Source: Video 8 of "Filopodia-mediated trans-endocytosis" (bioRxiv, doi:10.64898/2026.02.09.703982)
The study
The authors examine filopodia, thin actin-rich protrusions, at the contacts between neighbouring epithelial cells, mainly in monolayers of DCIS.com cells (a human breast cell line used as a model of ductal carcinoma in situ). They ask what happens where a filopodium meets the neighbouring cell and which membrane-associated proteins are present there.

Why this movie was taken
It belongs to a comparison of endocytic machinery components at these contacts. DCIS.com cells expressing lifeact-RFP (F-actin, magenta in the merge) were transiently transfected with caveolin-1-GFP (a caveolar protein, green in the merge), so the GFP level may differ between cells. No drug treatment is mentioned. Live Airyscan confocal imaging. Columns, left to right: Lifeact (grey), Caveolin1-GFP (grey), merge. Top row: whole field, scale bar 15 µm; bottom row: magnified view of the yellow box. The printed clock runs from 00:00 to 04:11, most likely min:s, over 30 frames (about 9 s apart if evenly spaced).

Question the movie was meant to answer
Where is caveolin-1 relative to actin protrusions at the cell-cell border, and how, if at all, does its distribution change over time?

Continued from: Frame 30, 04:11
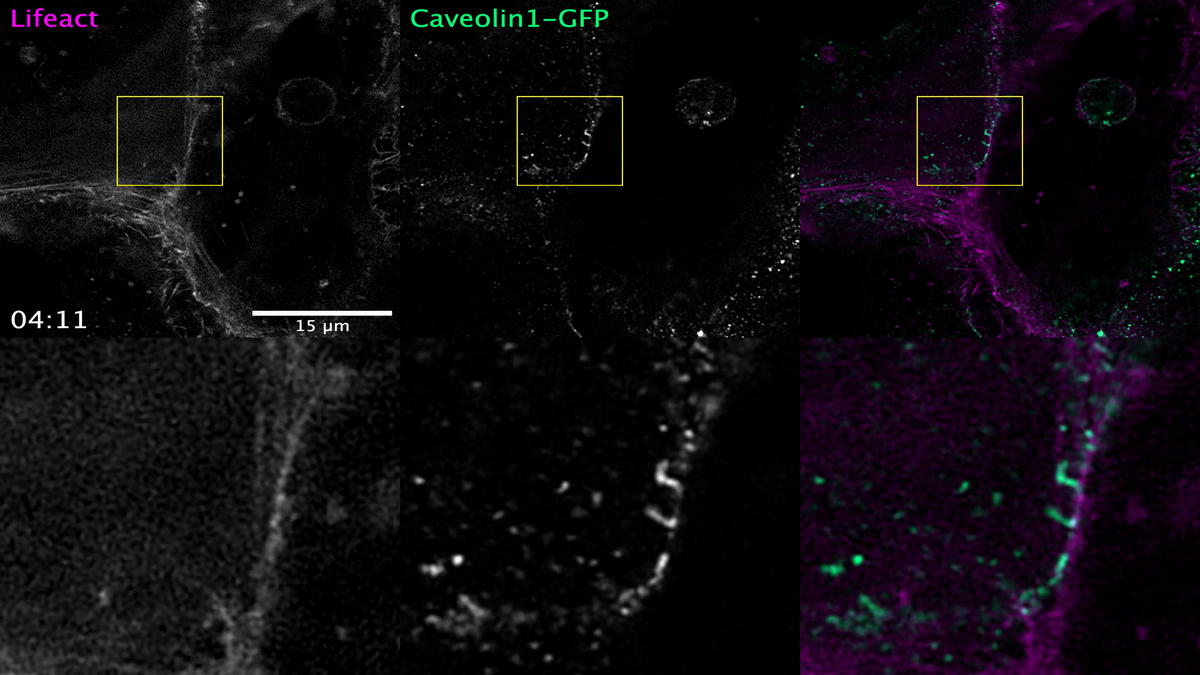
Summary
Neighbouring DCIS.com cells meet at actin-rich borders and extend filopodia from them. Caveolin-1, the membrane protein that builds caveolae, is concentrated on the GFP-positive side of one border, probably in the membrane that receives its GFP-poor neighbour's filopodia. At 00:00 it forms a beaded row along the contact, streaks along long filopodia, and a streak running about 1 µm beyond the tip of a short one. Between 00:51 and 01:09 this streak separates as the filopodium shortens. A bright caveolin-1 spot follows the retreating actin tip, while the detached part dims to faint puncta by 01:43. A thin thread seen at 01:17 is gone by 01:26. Around 02:01–02:18 the spot spreads into a beaded border segment. The long filopodia dim, but one still runs through its caveolin-1 cluster until about 03:10. From about 02:53 to 04:11, filopodia at the lower-left contact carry nearly stationary caveolin-1 caps at their tips. A hook and a spur stay anchored at the boxed border and flex, while small actin spikes come and go.

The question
The movie answers this partly. Caveolin-1 lines the border, about 0.2 µm to the GFP-positive side of the actin ridge, and marks some filopodia along their length or at and beyond their tips. The 00:00 frame shows the streaks best, and the 04:02 frame shows the caps at the lower-left contact. The association is selective: spikes on the GFP-poor side and a new filopodium at 02:35–03:01 have little matching lining. Its distribution changes locally: one streak detaches (00:51–01:09), a spot spreads along the border (02:01–02:18), and the hook and spur flex in place (03:10–04:11). The border row largely persists, and total caveolin-1 signal is steady while lifeact dims by roughly a third, so late loss of faint actin is uncertain. The movie does not establish which cell's membrane carries the signal, whether caveolin-1 is recruited on filopodial contact, or whether it is internalised.

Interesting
First, a caveolin-1 spot moves back with the tip of the retracting short filopodium while the membrane streak beyond it stays behind. The tip may pull a tubule that then breaks. I am moderately confident that spot and tip move together, but less so that retraction caused the break or that the streak left the surface. Differently labelled neighbours, a membrane dye, dynamin-2 imaging and an extracellular quench would test this.

Second, no filopodium is resolved inside the hook and spur. They could be caveolin-rich tubules, or folds; the hook lies at a fork between two actin strands and may be a membrane edge. In fibroblasts, caveolin-1 without cavin forms large, tension-sensitive invaginations [PMC9859760], and overexpressed GFP-tagged caveolin-1 forms irregular aggregates in other cells [PMC4440517]. Confidence in their identity is low. A cavin marker, endogenous tagging and correlative electron microscopy would decide.

Third, the GFP-poor cell's area contains a round body about 6 by 5 µm, whose actin rim persists throughout, with caveolin-1 puncta at its rim and inside. It could be engulfed material from a GFP-positive cell, a large vacuole or an overlying bleb. My confidence in any identity is low. Z-stacks, mixed-colour cultures and lysosomal or cell-death markers would distinguish these.

